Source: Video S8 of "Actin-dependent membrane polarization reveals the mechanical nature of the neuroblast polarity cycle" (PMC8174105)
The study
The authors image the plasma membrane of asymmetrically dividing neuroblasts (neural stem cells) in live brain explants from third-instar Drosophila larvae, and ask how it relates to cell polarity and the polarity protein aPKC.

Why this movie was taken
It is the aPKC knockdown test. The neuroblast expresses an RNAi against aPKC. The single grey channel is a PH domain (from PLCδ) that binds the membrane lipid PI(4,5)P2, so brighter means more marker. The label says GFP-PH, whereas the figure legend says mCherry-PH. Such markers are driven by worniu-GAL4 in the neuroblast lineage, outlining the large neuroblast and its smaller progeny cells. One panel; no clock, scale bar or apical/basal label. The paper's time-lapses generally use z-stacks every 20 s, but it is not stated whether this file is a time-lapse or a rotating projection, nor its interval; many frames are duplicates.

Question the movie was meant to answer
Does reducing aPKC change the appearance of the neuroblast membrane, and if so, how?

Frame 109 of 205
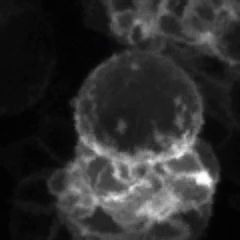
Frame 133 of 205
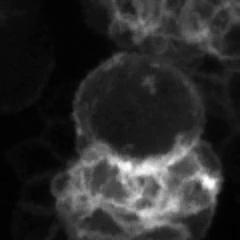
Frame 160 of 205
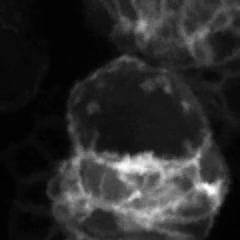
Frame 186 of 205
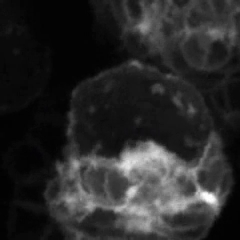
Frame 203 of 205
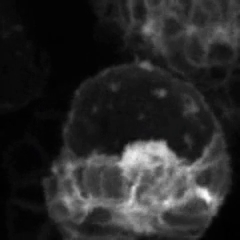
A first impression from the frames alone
A ruffled membrane mound grows from a focal site on the cleavage boundary long after patches stop arriving. The boundary first brightens at a spot off its centre (127-139). The bright stretch then widens, turns ragged (145-168) and rises into the large daughter as a serrated, flat-topped mass (174-203). Few surface patches are arriving by then, so gathered folds alone do not explain the growth. Inference: local protrusion or membrane delivery at the contact between the new daughters, perhaps seeded at the midbody. Protrusions at this site after cytokinesis are known from other neuroblasts; a lasting mound that indents the stem cell is the less explained part.

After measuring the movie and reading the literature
Stem cell's new contact regrows membrane folds
After one fly neural stem cell divides, a bright ruffled mass of membrane grows at the contact with its progeny; two untreated cells also brighten there, and a 2018 study already described such membrane extensions forming around the division remnant.

Drosophila neuroblasts bud off small basal daughters and stay pressed against them. Is the bright, serrated mound that rises on this contact after division in the aPKC RNAi movie unusual?

First, what could not be tested. The movie has no midbody or actin label and no z-sections, and the paper's still from it is a maximum projection. "Indents the stem cell", "seeded at the midbody" and "membrane delivery" are therefore untested.

The mound is real, in one cell and one division. The 205 frames hold 85 distinct images. The contact starts concave, its centre 9-10 px below the flanks, is level near frame 155 and stands about 12 px above them by frame 186. Area above the flanks goes from zero to about 600 px, while relative brightness peaks early, at frame 131. The start is off-centre, as the reader said. Edge roughness did not rise. The movie also opens with a similar ragged mass, which thins as the cell rounds for mitosis, so the late mound looks like the return of an interphase state.

Two cells without the RNAi could be scored. Both brighten at the new contact after division (2 of 2). Both have a thick contact bulging towards the neuroblast in interphase: measured in a medial slice in S3, where it falls from 5-9 px to zero on rounding, and by eye in S5, where it sits in a notch of the cytoplasm. But the rise into a mound soon after division was not reproduced: S3's new contact is bright yet still flat at 12 min after anaphase (0 of 1), and my mask failed in S5. An earlier or larger bulge under aPKC RNAi thus remains possible, though it rests on one cell against one, projection against section.

The source paper describes progeny contacts and reports no effect of aPKC RNAi on membrane structure; its figures do not show this stage of the RNAi cell. Loyer and Januschke (2018) describe the phenomenon: with the same marker, membrane extensions grow from the neuroblast/daughter interface into the neuroblast, around the midbody, within 5 min of furrow closure, last through interphase and vanish at prophase, at an actin-rich contact. If images are 20 s apart, brightening here comes 3-4 min after frame 102, which fits. A later paper notes protrusions at the cleavage site.

I conclude that the event is true, and that its most likely cause, local membrane extension at the new contact, is already published. A progeny sheet seen in projection is the main rival. Interest is low.

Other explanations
1. Progeny lamella or shifted progeny cell lying over the front of the neuroblast in projection: about 17% alone, and may contribute. For: MIP; progeny sheets with fringed edges cover the basal neuroblast in Fig. 1C-E and the text; progeny shuffle below the boundary. Against: the mound widens continuously from an edge already bright, with no cell outline.
2. aPKC knockdown makes the contact bulge earlier or more: about 10%. For: S3's new contact is bright but flat at a comparable time. Against: one cell each, section against projection; both controls show a bulging contact in interphase; authors saw no effect on membrane structure. Knockdown in this cell is not verified.
3. Left-over patches gathered by the basal flow: about 2% as sole cause; area grows mainly at 155-186, well after cleavage.
4. Display, bleaching or saturation artefact: about 1%; geometry agrees at three thresholds.

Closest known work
PMC6138640 (Loyer and Januschke 2018, opened), nearest: in larval neuroblasts with PH::GFP or Rap1::GFP, tubular extensions grow from the neuroblast/GMC interface into the neuroblast cytoplasm, around the Septin2-labelled midbody, within 5 min of furrow closure, last through interphase and vanish at prophase; the interface is rich in F-actin, Flare and Cindr; tubules survive GMC ablation. Same: cell type, marker, site, onset, persistence, loss on rounding. Left as new: at most that it happens in one cell labelled aPKC RNAi, and its coarse mound shape in projection.
PMC10331462 (opened): protrusions between the daughters at the cleavage site at the end of division; mainly about apical mitotic protrusions.
PMC8174105 (source, opened): progeny contacts and their cycle, no mound.
PMC6524966 (abstract only): cortical flows in the polarity cycle.

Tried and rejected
First edge trace started too low (row 150) and clipped the mound; redone from row 115. Roughness did not rise. Mask solidity as a test of the S5 cytoplasm notch failed: the mask merged neighbouring cells, so that notch stays an observation by eye. S3 post-division bulge was tested and not found. Bleaching and saturation rejected. S6 has no post-division frames; S4's DMSO clip was seen only at coarse sampling, ending soon after division. Searches 24, 32 and 38 gave nothing closer than the papers opened.

